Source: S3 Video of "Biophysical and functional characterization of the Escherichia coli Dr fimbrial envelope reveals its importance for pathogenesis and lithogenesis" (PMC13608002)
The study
The authors ask how Dr fimbriae, thin protein fibres on the bacterial surface, affect the cell's physical properties and its contacts with surfaces. They compare laboratory E. coli AAEC191A (no type 1 fimbriae) carrying a Dr fimbriae plasmid (Dr+) or a control plasmid (Dr−).

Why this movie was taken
It is part of a test of attachment strength on different materials; here, untreated polystyrene, a hydrophobic surface. Bacteria in PBS (pH 7.0 in the matching figure) lie in a liquid layer about 10 µm thick between the polystyrene and a glass coverslip, at 25 °C. Evaporation makes the liquid edge recede. Phase contrast, no fluorescent marker. Left panel Dr+, right panel Dr−. Printed labels: a, air; m, meniscus; b, bacteria (liquid side). A printed note on the left gives the focus at the start: bacteria attached to polystyrene. Recorded at 5 frames per second; the caption says 80 s, the figure legend 1 min. No clock in the frames shown. Scale bar 50 µm.

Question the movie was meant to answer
What happens to Dr+ and Dr− bacteria on polystyrene as the meniscus passes?

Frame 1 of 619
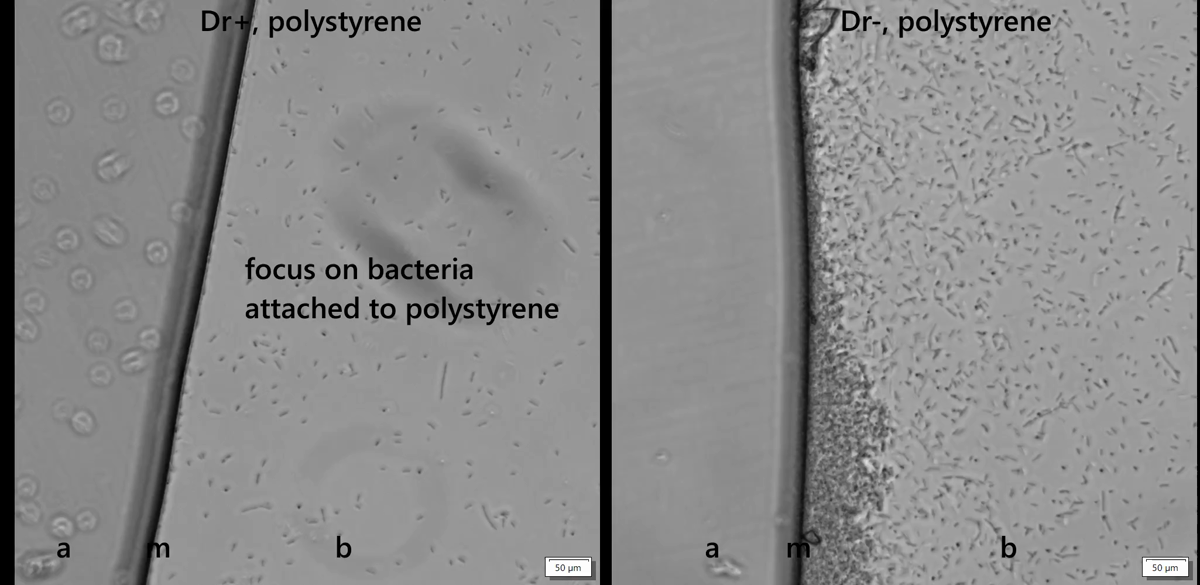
These are *E. coli* cells in a thin PBS film between polystyrene and glass, and the question is how firmly their surfaces hold to plastic. The strain lacks type 1 fimbriae, so the planned difference is the Dr fimbriae, thin fibres of polymerised protein subunits. In the host, Dr fimbriae bind receptors such as CD55 and type IV collagen [PMC2685729]; polystyrene offers none, so any grip here must be nonspecific, probably through hydrophobic and electrostatic contacts. As evaporation pulls the meniscus back, surface tension at the air–liquid line tugs on each cell it crosses, with a force that can exceed many nonspecific bacterial attachments. Cells either stay on the plastic or are carried off with the liquid.

The meniscus already lies within both fields. Dr− cells are crowded into a thick band against its liquid side, densest toward the lower part, while the dried plastic behind is almost bare, which suggests that the moving edge has been collecting them. Dr+ cells are sparser and form no such band. The Dr+ bacteria in PBS are sharp, so they lie in the focused plane of the plastic; the ringed bodies on the air side, much larger than single cells, are out of that plane and so are probably bacteria left behind on the opposite glass. The unequal cell densities could also affect crowding, and one frame cannot show detachment, so individual cells must be followed as the edge crosses them.

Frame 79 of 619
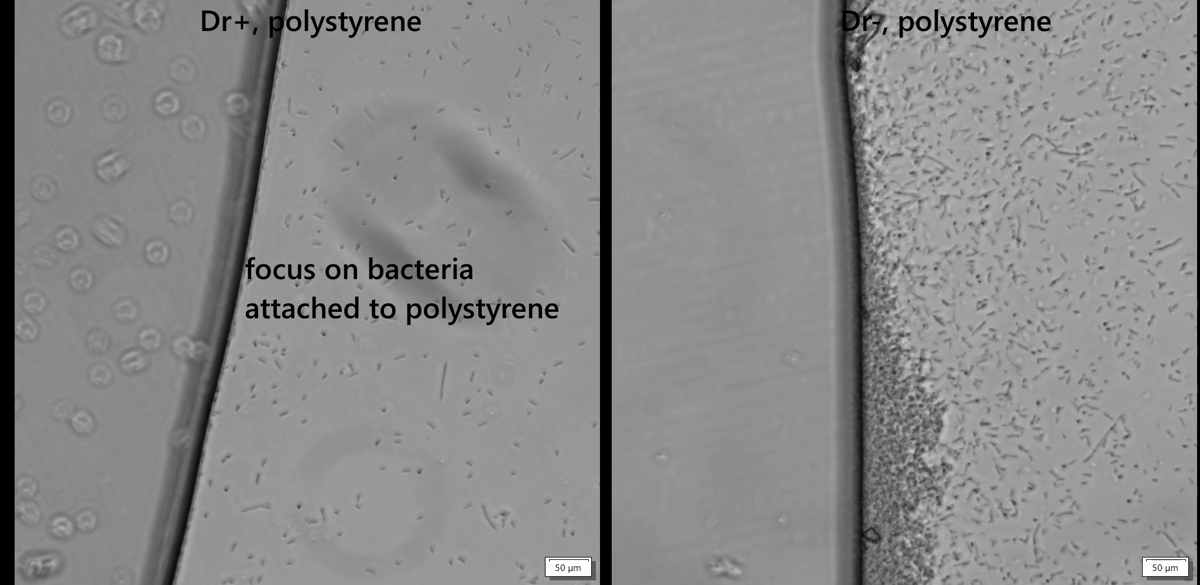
The Dr+ cells on polystyrene hold still until the PBS edge reaches them, but none is seen to survive its passage. Ahead of the meniscus, bacteria keep the same positions and orientations, so they are held to the plastic rather than drifting. The edge has withdrawn about 0.8 of a scale bar over at least eight such sharp cells, and none reappears sharp in the grey border behind it. What emerges there are a few more large rings, which do not take the places of the crossed cells and stay fixed. They are out of focus while the plastic is in focus, so they are probably bacteria held on the glass. The border may still hide cells, so removal from plastic is likely but not yet certain.

The Dr− band moves with its meniscus, leaving almost bare plastic and only an occasional faint ringed body. Many Dr− cells in open liquid shift and reorient, and a long chain drifts away from the edge, so many were probably unattached or barely held before the edge arrived. The band therefore shows poor retention rather than proving that cells were torn off. The Dr− edge also travelled farther, so the two tests are not perfectly matched.

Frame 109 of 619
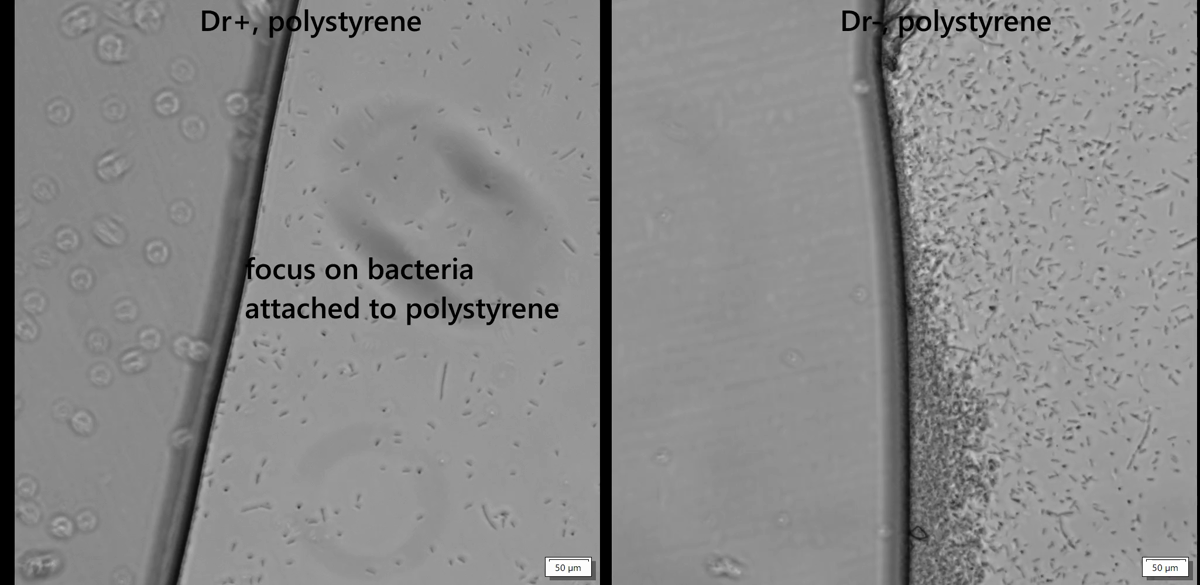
The Dr− cells are being carried with the retreating PBS rather than pulled off the plastic one by one. Their edge advances by roughly one scale bar, and the dense band keeps about the same width, as does the clump at its upper end. In open liquid, cells keep reorienting, and the long chain drifts with the edge, staying about as far ahead of it. Liquid flow is probably moving cells that were never firmly bound, so this interval gives little sign that the edge is still collecting stationary ones. Retention is rare but not zero: a small ringed body emerges behind the edge and stays put, and another is appearing near the clump, on a surface that cannot yet be told.

The Dr+ edge creeps only slightly, mostly in its upper part. Bacteria ahead of it keep their positions and orientations, so they still grip the plastic under liquid. The out-of-focus ringed bodies behind remain fixed, probably on the glass. So few cells on plastic are newly crossed that this is a weak test of whether they survive the edge.

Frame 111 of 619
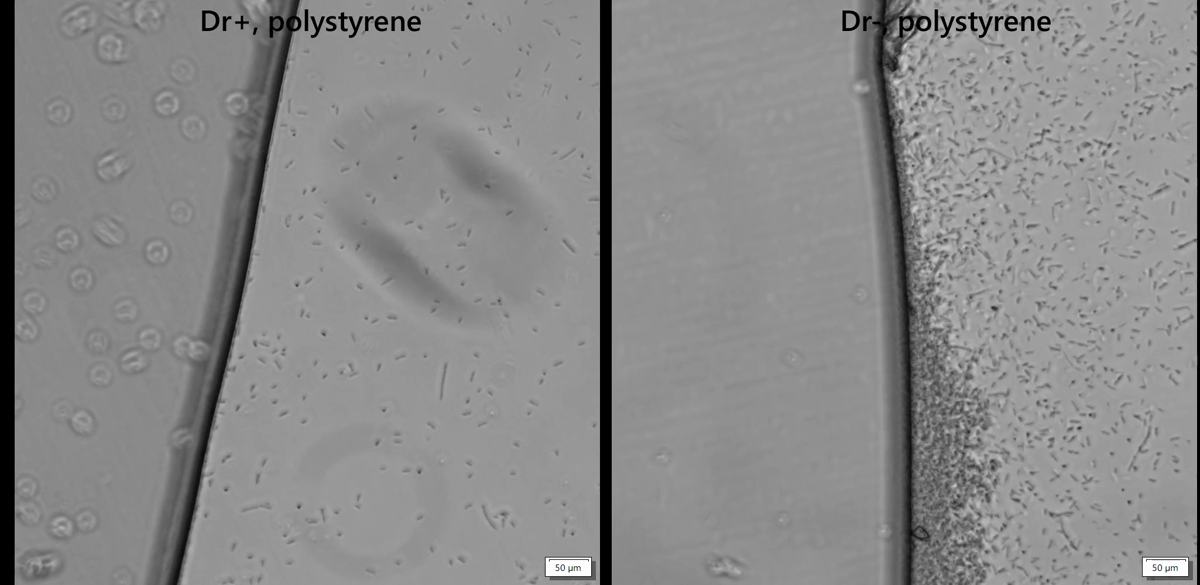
The Dr+ cells stay locked in place over an interval that is probably well under a second, while the Dr− cells already move. Dr+ bacteria in PBS show no measurable shift, whereas Dr− cells in open liquid reorient and drift by roughly a micrometre in the direction the edge is retreating. This side-by-side difference supports attachment of Dr+ cells and looseness of most Dr− cells, even though stillness over so short a time would be weak evidence alone, because a freely diffusing *E. coli* would probably shift by only about a micrometre. Neither edge moves by more than about a micrometre, so no further cell on plastic has been put to the test, and the ringed bodies behind stay fixed.

The printed note has gone, exposing more Dr+ cells in the liquid, including some close to the edge. They were hidden, not newly arrived, and can now be followed as the meniscus reaches them.

The Dr− band and the clump at its upper end remain against the meniscus, with no clear new loss or retention of cells.

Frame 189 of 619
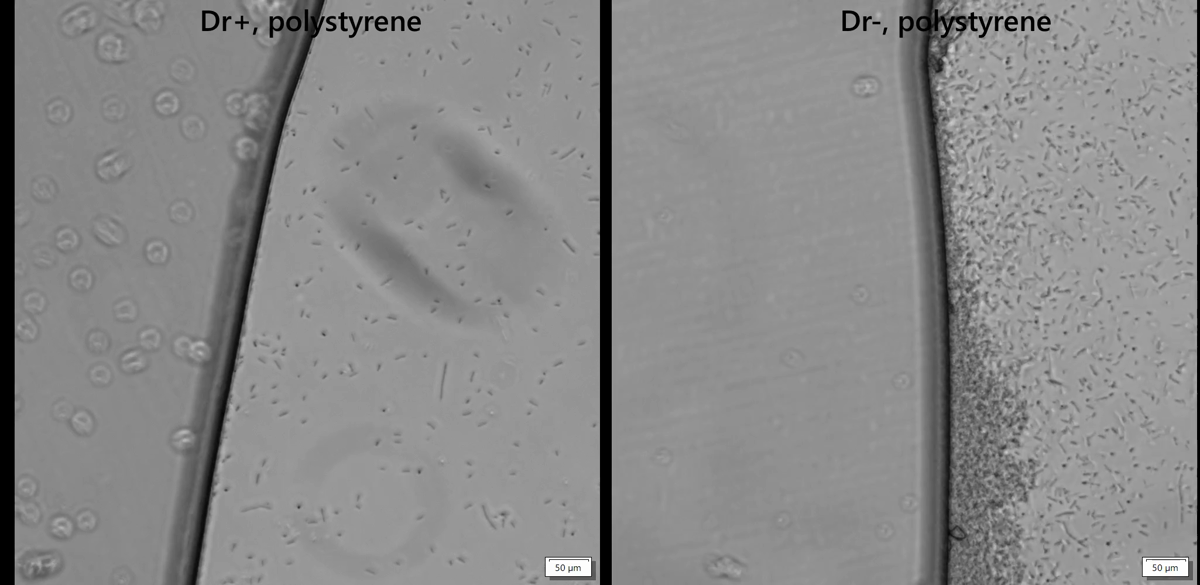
The Dr+ cells on plastic keep their grip only while PBS covers them, as far as can be seen. The edge creeps about half a scale bar at its ends and less in the middle, passing over several more sharp cells, and none stands sharp on the dried side. Instead a new ringed body separates behind its upper part while others lower down emerge fully from its dark border. All remain fixed, and all are out of focus while the plastic is in focus, so they are probably cells that resist capillary pull on the glass. Bacteria still in PBS keep their places and orientations.

The Dr− edge travels about one scale bar but slows, with most of its advance early in the interval. The band and clump go with it at nearly unchanged width, while cells in open liquid keep rearranging, so poor retention persists even at a slower pace. It is not absolute: the body near the clump separates and stays, and a few faint ones appear lower down. These may be a minority with strong nonspecific contacts, showing that Dr fimbriae are not strictly required to stay behind, on whichever surface holds these bodies.

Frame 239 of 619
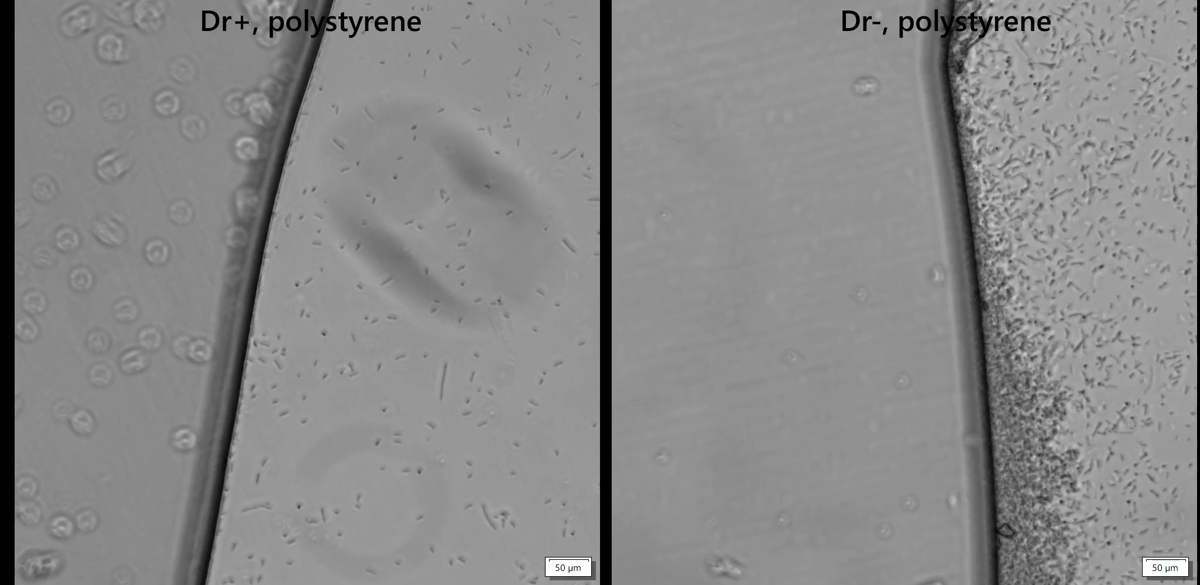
The Dr− cells are again swept along once their meniscus, slow at first, speeds up, mostly in its lower half. There the edge gains slightly more than a scale bar, and the packed band moves with it at almost the same width, together with a dark loop-shaped particle lodged in it. Because the band stays intact through both pause and restart, the pause gave these cells no visible hold on the plastic. The edge lags beside the upper clump, which may be locally resisting it, though uneven evaporation could do the same. A few cells do resist: one bright ringed body separates behind the edge and stays, and two more are emerging lower down, very few given the crowd at the edge.

The Dr+ edge creeps only about a quarter of a scale bar, but the dried strip is now wide enough to judge. At least seven cells that were sharp on the plastic at the start of the movie lay where the strip is now clear of the border's darkest part, and no sharp cell stands there. Capillary pull has therefore most probably removed them. Two more ringed bodies become distinct in the border, out of focus and so probably on glass, while cells still in PBS keep their places.

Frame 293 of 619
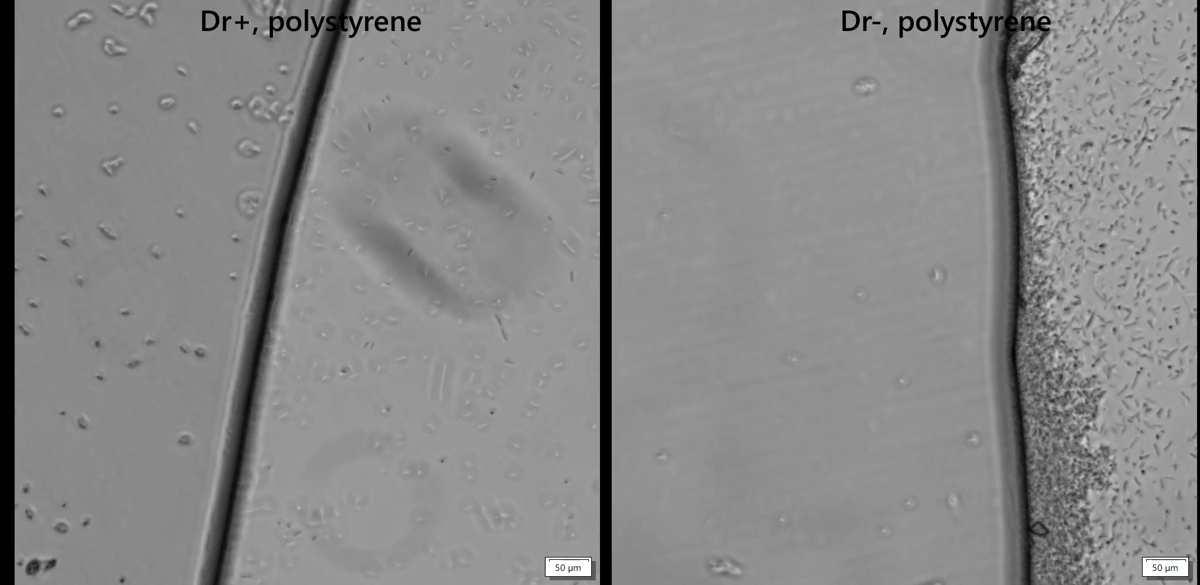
The Dr+ cells left behind by the meniscus are now seen more directly, and they are not on the plastic. Refocusing away from the plastic shrinks their rings, at unchanged positions, to compact bodies the size of single bacteria or small groups, while most bacteria in the PBS, sharp until now, lose their dark outlines. The retained cells and the cells on polystyrene therefore lie at different depths, and the retained ones are most likely on the glass. A few dark rods turn sharp in the liquid at this new depth and hold still, so these are probably Dr+ cells on glass that the edge has yet to reach. The Dr+ edge creeps perhaps a third to half a scale bar, and a cluster and two bodies in its upper border come clear and stay.

The Dr− edge now moves fastest in its upper part, over a scale bar, catching up with the lower part but leaving a small kink midway. The upper clump travels with it, so it was not anchoring the edge for long. One body separates lower down and stays, but the newly dried upper strip is bare, fitting weak Dr− retention.

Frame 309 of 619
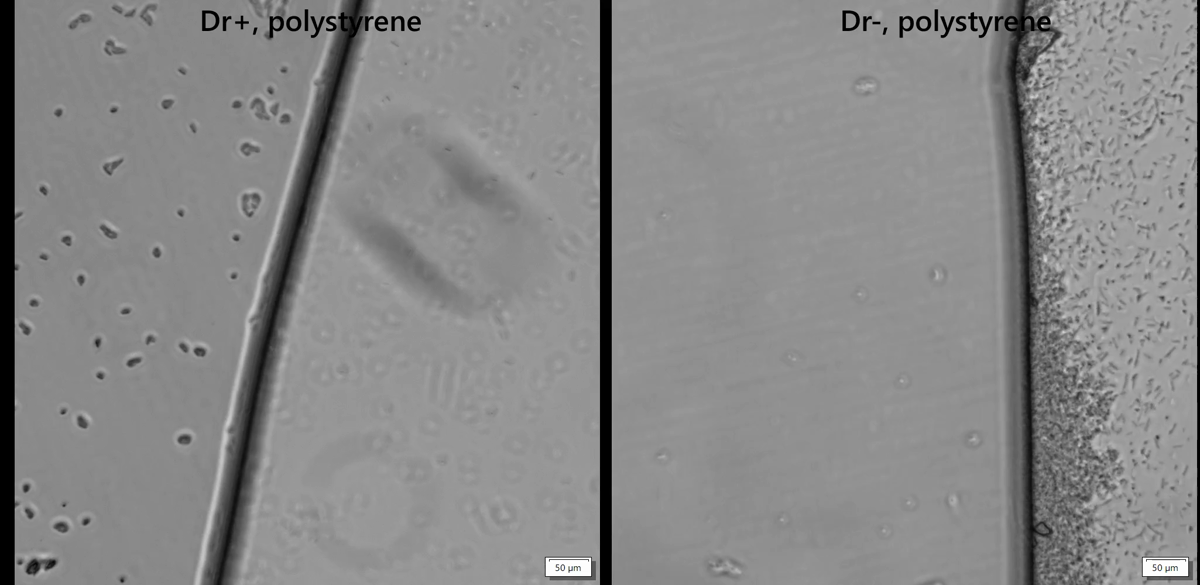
The Dr+ cells left behind are now clear as compact dark bodies, some of them groups: one large ringed body resolves into a cluster of cell-sized parts, so retained Dr+ cells include aggregates, where cell–cell contact may add to the hold. They stay put after exposure. They sharpen just as the bacteria on plastic blur, so the surface that holds them is most likely the glass. The Dr+ edge creeps about a third of a scale bar in its upper half and little below, and small bumps appear along its air-side border and stay fixed as it withdraws, probably further retained cells emerging. The liquid-side cells have blurred because focus moved, not because they detached. The few that still look dark and rod-like keep their positions, as expected for cells stuck to the glass.

The Dr− edge moves about a quarter of a scale bar, smoothing out its kink near the middle. Its crowded band and loop-shaped particle move with it, and no new body appears on the dried strip. The edge again lags slightly beside the upper clump, so local resistance there remains possible.

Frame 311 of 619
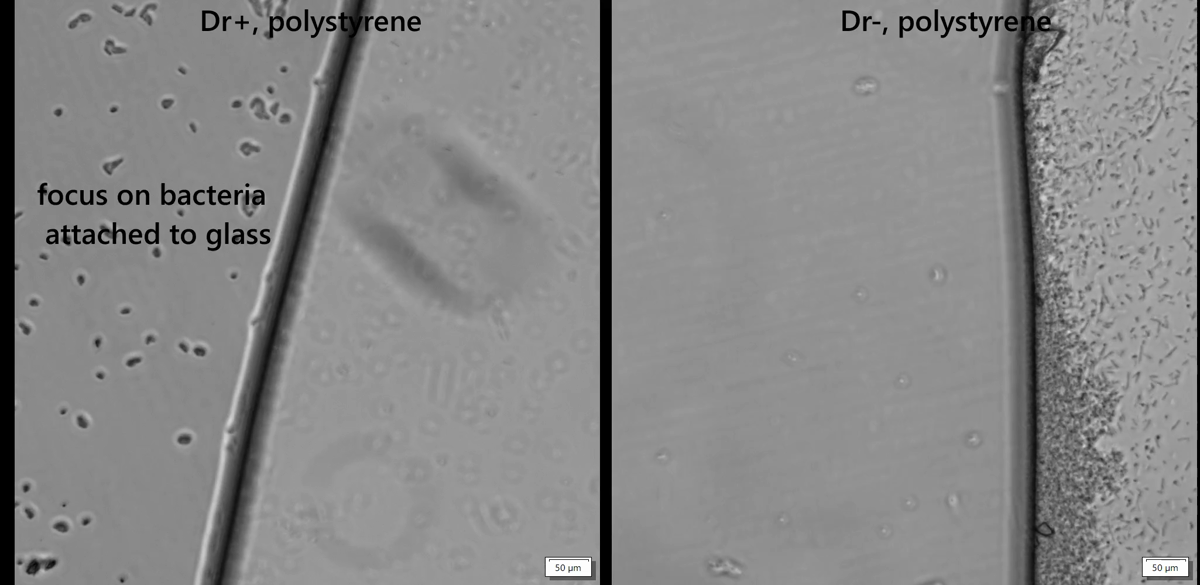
The bacteria barely change over this interval, which is probably well under a second, but the new printed note settles where the retained Dr+ cells are: it says the focus is on bacteria attached to glass. The sharp, fixed cells and clusters behind the Dr+ meniscus are therefore on the coverslip, and they looked ringed earlier because focus was on the plastic. They show grip on glass.

Dr+ cells on polystyrene kept their places in the liquid, so they were attached before the edge came, but the strip dried while the plastic was in focus carried no sharp cells. Capillary pull has therefore probably removed them. The ringed bodies on the Dr− air side may likewise be on glass, making retention on plastic even rarer.

The Dr+ edge is essentially still. The Dr− edge advances a few micrometres with its band, and cells in open liquid move the same way. A small bright spot appears in its upper border, possibly another retained cell emerging.

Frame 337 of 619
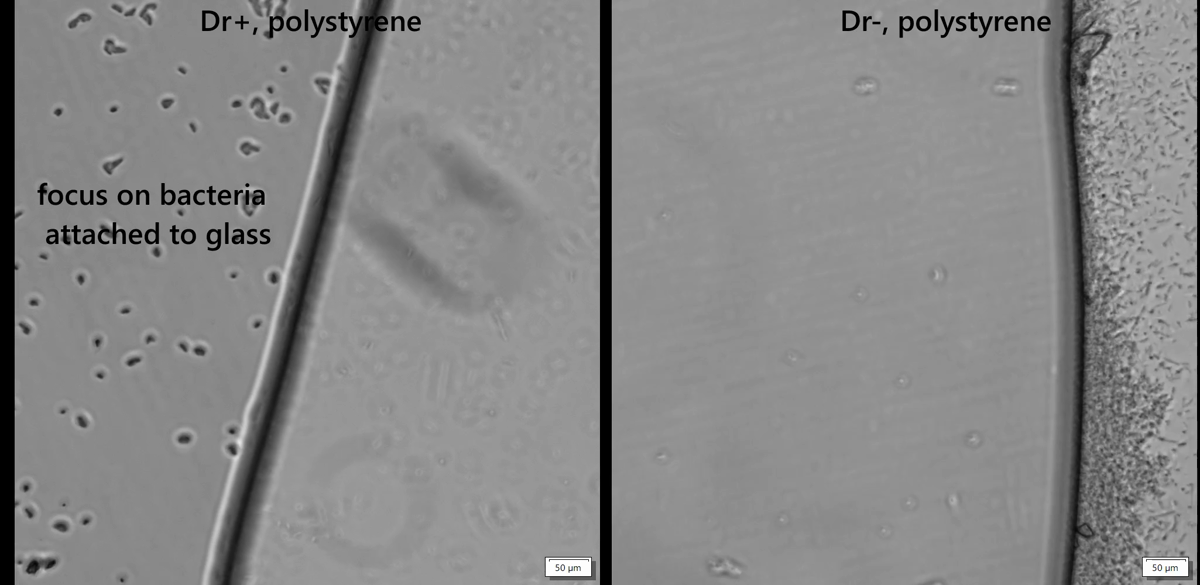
The new Dr+ evidence is again for grip on glass, not on plastic. As the edge retreats by roughly a quarter to half a scale bar, the bumps in its air-side border separate into compact dark cells or small groups, including a pair lower down. They match those already exposed in the glass focus and stay where they emerge. The blurred bacteria still in the liquid, probably those on polystyrene, have no obvious blurred counterparts behind the edge. That hints that capillary pull removes them, but contrast changes in air, so this needs refocusing on the plastic.

The Dr− edge moves about one scale bar at a fairly steady pace, with its band, clump and loop-shaped particle, while open-liquid cells keep rearranging. The bright spot in its upper border becomes a two-lobed ringed body and stays put, confirming one more retained cell or small group, though which surface holds it is unclear. The rest of the newly dried strip is almost bare, so retention remains rare.

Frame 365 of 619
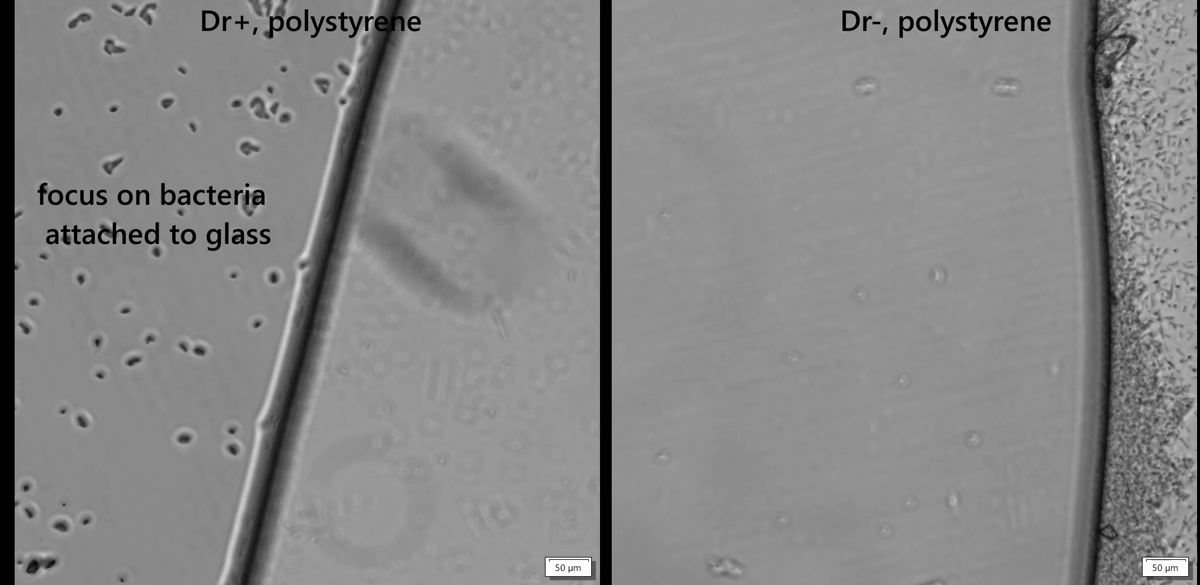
The Dr+ cells on glass keep resisting as the meniscus withdraws by about a third to half a scale bar. A group previously touching the upper border is now clear of it, and another small dark body begins to emerge beside it. Two bumps form lower in the air-side border and stay put as the edge moves on, probably where the liquid clings to further cells held on the coverslip. The older bodies stay fixed. Blurred cells in the PBS, probably those on polystyrene, still show no obvious counterparts on the dried side, so removal from plastic remains a possibility that this focus cannot confirm.

The Dr− edge moves about half a scale bar, slower than in the last interval, and its crowd, clump and loop-shaped particle travel with it. Beside the upper edge the cells look somewhat more crowded, as if the liquid were gathering loose cells there. One faint body emerges lower down and stays, so retention remains rare, on whichever surface holds it.

